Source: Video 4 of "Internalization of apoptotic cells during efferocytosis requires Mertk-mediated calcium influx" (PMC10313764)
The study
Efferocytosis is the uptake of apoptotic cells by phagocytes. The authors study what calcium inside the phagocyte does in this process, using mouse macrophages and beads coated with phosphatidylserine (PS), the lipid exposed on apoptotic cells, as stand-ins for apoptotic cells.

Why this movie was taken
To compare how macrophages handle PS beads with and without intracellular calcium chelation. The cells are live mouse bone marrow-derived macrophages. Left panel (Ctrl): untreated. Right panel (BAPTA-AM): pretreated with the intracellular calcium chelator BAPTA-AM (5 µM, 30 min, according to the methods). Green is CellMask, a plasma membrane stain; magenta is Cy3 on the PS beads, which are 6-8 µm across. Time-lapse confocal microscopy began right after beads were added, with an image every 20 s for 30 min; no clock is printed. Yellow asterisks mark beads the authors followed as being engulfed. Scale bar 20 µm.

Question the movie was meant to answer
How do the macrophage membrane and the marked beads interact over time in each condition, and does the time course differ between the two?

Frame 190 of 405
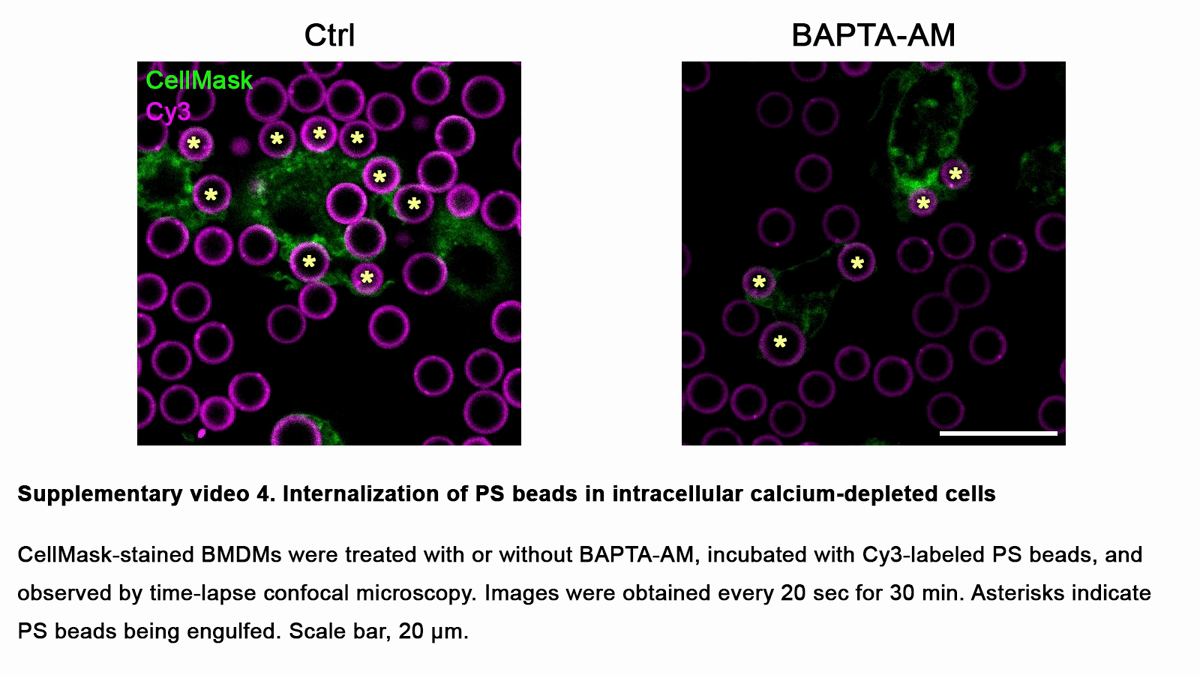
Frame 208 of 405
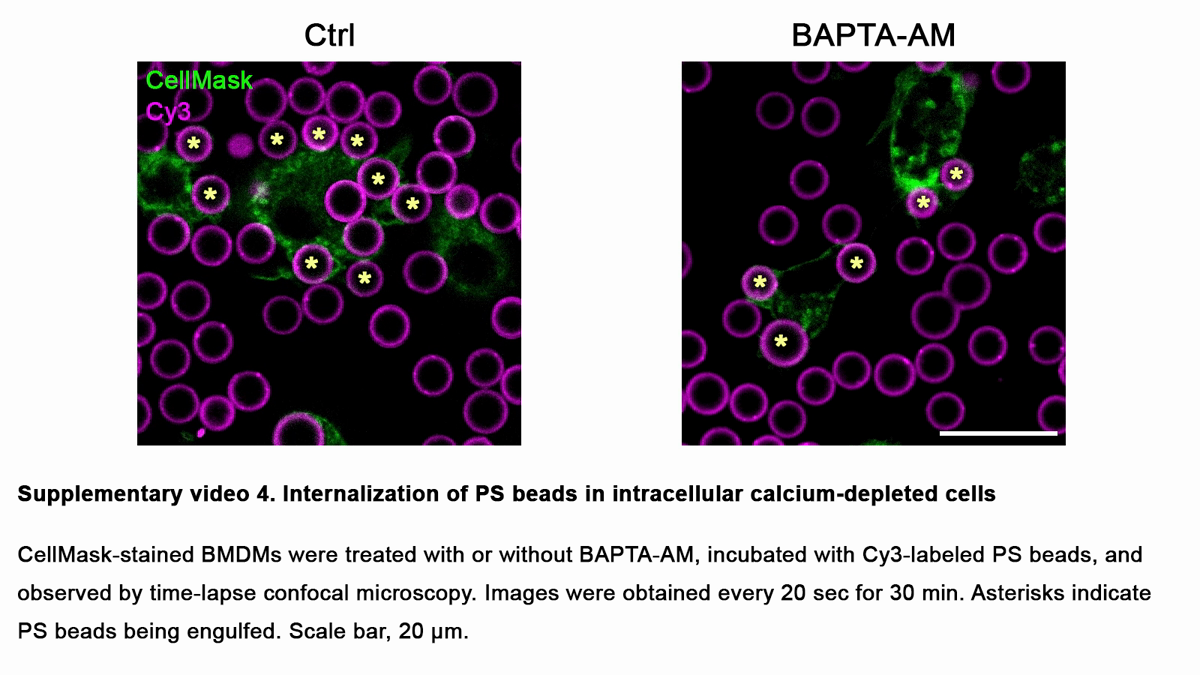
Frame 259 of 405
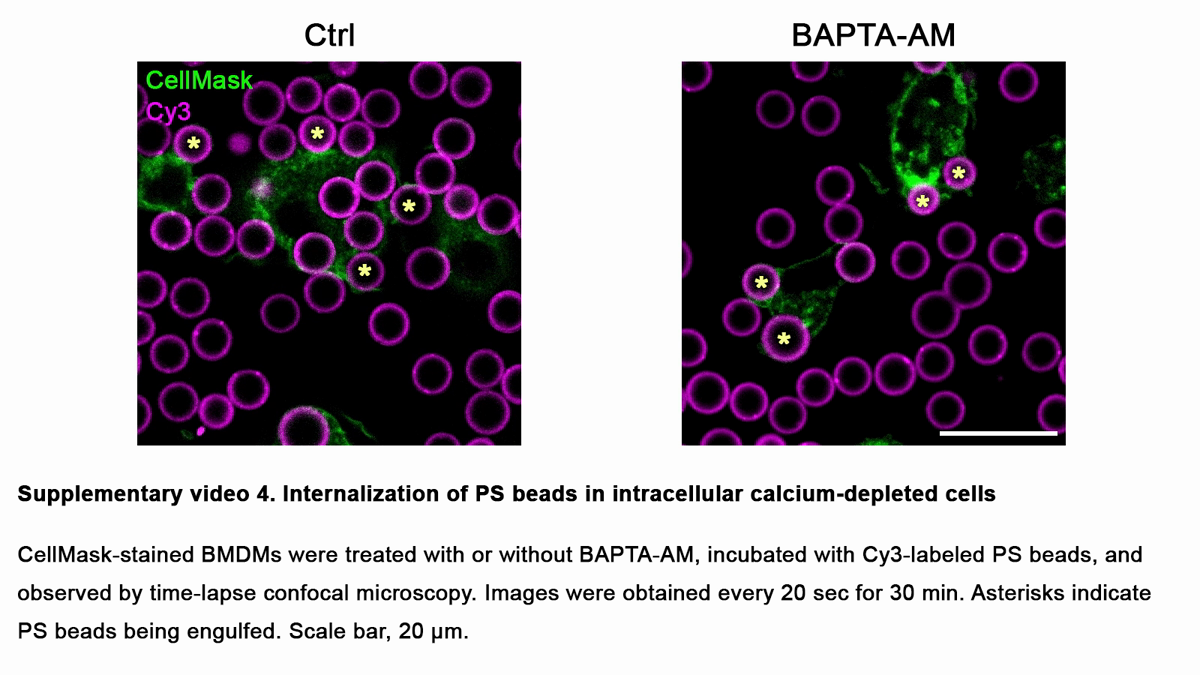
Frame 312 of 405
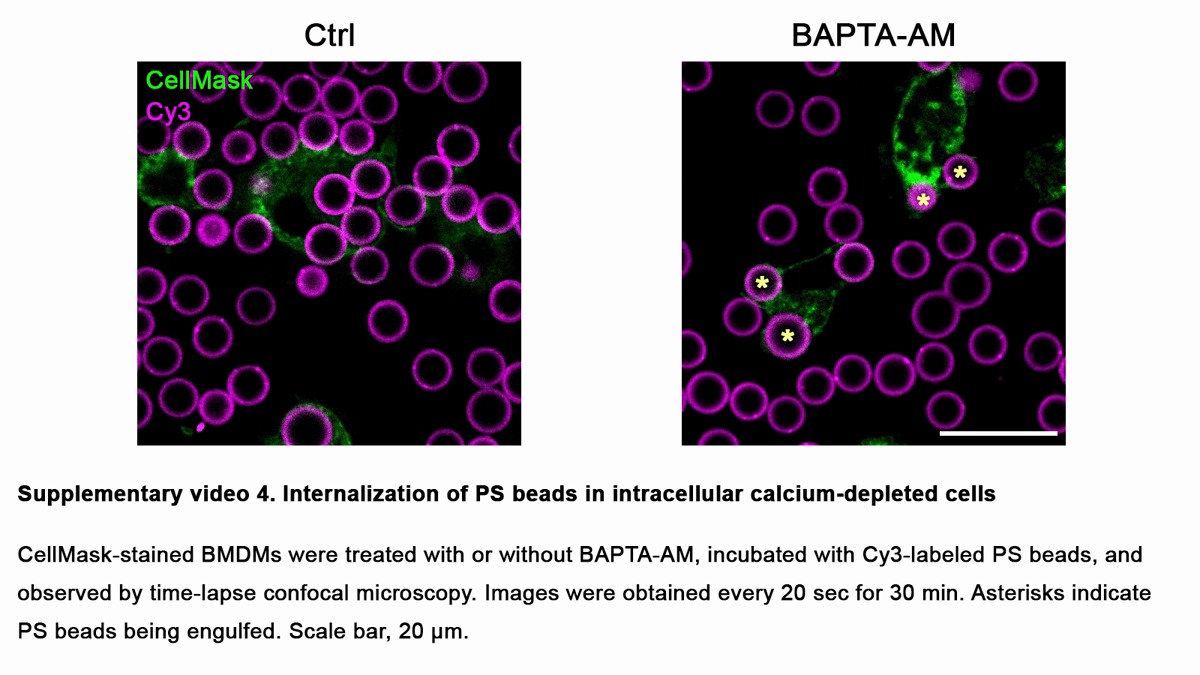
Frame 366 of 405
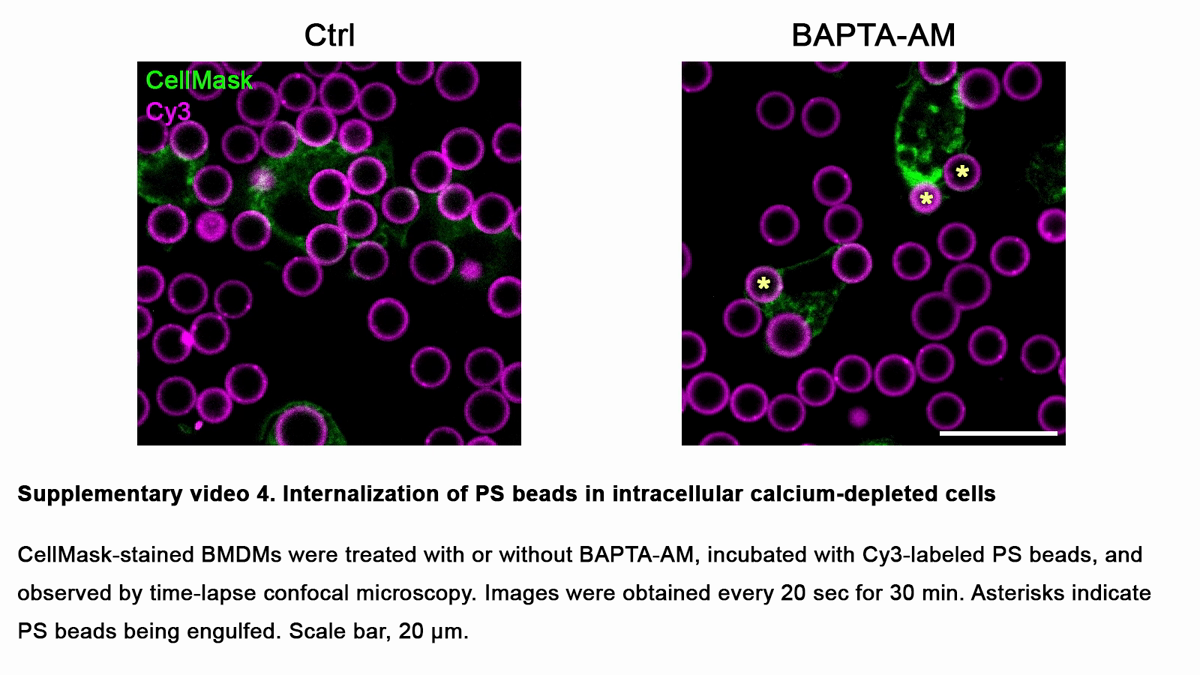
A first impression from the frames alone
No new uptake is marked for roughly the second half of the movie although beads keep touching the cell. Seen: all twelve control marks start between about frames 46 and 184. None starts later, although many unmarked beads contact the large cell and its neighbours and folds still form (253, 287, 333). Large ruffles also look fewer and CellMask dimmer after the early burst. Inference: after taking on about ten beads the cell may become refractory through use of surface membrane, receptor occupancy or a satiation signal. Chelated cells also gain no new mark after about frame 92, at far lower load, so annotation choice, bead geometry or plain loss of activity could explain it instead.

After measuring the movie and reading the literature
Uptake marks stop, but uptake attempts continue
The yellow marks for newly eaten beads do stop after 13 minutes, but a companion movie of the same cells carries the authors' own marks on two further beads after that time, so the pause does not show that the cells were full.

The first reader saw that control macrophages gain no new uptake marks in the second half of the movie, and wondered whether a cell that has eaten many beads becomes refractory. That cause cannot be tested here: load, membrane and receptors were not measured, and there was no second wave of beads.

The marks behave as described. All twelve begin between frames 39 and 181 (2.7 to 13.3 minutes), and none begins later. About nine belong to the large cell.

The step from marks to biology fails for the field as a whole. Supplementary video 6 shows actin and DIC of the same fields; beads overlay to within two pixels, and the wrong panel does not match. Of its eight control marks, four start after frame 184, and two of those four are on beads never marked in video 4. One, by the left cell, gains a membrane cup and then actin over 57% of its rim. The other gains an actin ring that fades, and may be an abandoned attempt. Beads away from cells score essentially zero on the membrane measure. So attempts continued, though I did not see any of these finish, and neither is clearly on the body of the large cell.

Why did marks stop? New beads entering the plane dwindle to almost none around image 40, the image of the last mark, and fresh membrane contacts dwindle too. This is only part of the answer, because marks follow arrival by a median of 17 images; falling supply should have left a tail of later marks. The authors scored beads from first cup to full enclosure, so they probably left out late or unfinished cups; that is inference. The membrane stain also loses about two thirds of its signal, and the chelated panel dims as well.

Some evidence favours the first reader. One bead touches the large cell throughout, with membrane on about 30% of its rim, and is never marked. But chelated cells also stop gaining marks, at frame 92 and after only five beads. In video 6 three of those same beads are first marked at 181 to 211, showing that mark onset depends on the channel scored. Control fields in videos 7 and 8 start six of nineteen marks after frame 184.

Satiety of phagocytes is known: heavily loaded fly macrophages engulf less debris, and fed mouse macrophages lose antibody-driven appetite. For the one large cell here it is neither shown nor excluded. I judge the apparent stop mainly an artefact of annotation, with bead supply and stain loss contributing.

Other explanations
1. Satiation or refractoriness of the large cell: about 12%. For: about nine marks, bead 10 in contact without uptake, no tail of marks after arrivals stop. Against: the low-load BAPTA field also stops; dimming in both panels; one cell, one plane. Untested: load, membrane area, receptors.
2. Photobleaching or CellMask internalisation hiding late cups: likely contributory. Green falls 66% (Ctrl) and 48% (BAPTA); bead 39's F-actin rises while CellMask falls. The two causes were not separated.
3. General decline on the stage: possible; fractional change falls in both panels. SiR-actin rises throughout (0.41 to 3.19 Ctrl), which may be probe loading.
4. Chance: one field, 12 marks. Controls of videos 7 and 8 pooled start 6 of 19 marks after frame 184, so 0 of 12 is low but comes from very few cells and marks that are not independent.

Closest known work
PMC7612538 (opened, passages), nearest: fly macrophages take up corpses largely without restraint, but cells with a high corpse burden engulf wound debris less ('phagocytic satiety'). Same: load-dependent loss of later uptake. Differs: in vivo, burden measured, different later target.
PMC13111440 (opened, passages): mouse macrophages fed antibody-coated targets lose over 90% of capacity on rechallenge; complement uptake is finite too. Same: refractory after a meal. Differs: Fc/complement route, washed rechallenge.
PMC10870015 (abstract opening only): factors sustaining continual efferocytosis.
What is left as new: nothing established. Fast satiety to PS beads in one cell would be a variant, and it is untested here.

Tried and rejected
A first crop cut off the top 60 panel rows; mark times were unchanged when redone. A first bead detector gave many false circles; the stricter one still made false tracks in gaps (45, 46, 47, 49, 50, 53, 54), removed by score and eye; tracks 38 and 48 lie over printed text and were disregarded as uptake. Supply as a full explanation was tested and weakened: marks lag arrival by a median 17 images. Time-shifted registration sometimes matched as well because beads had settled, so it supports the same field more than exact timing. The late BAPTA marks in video 6 were first read as new; by position they are old beads.

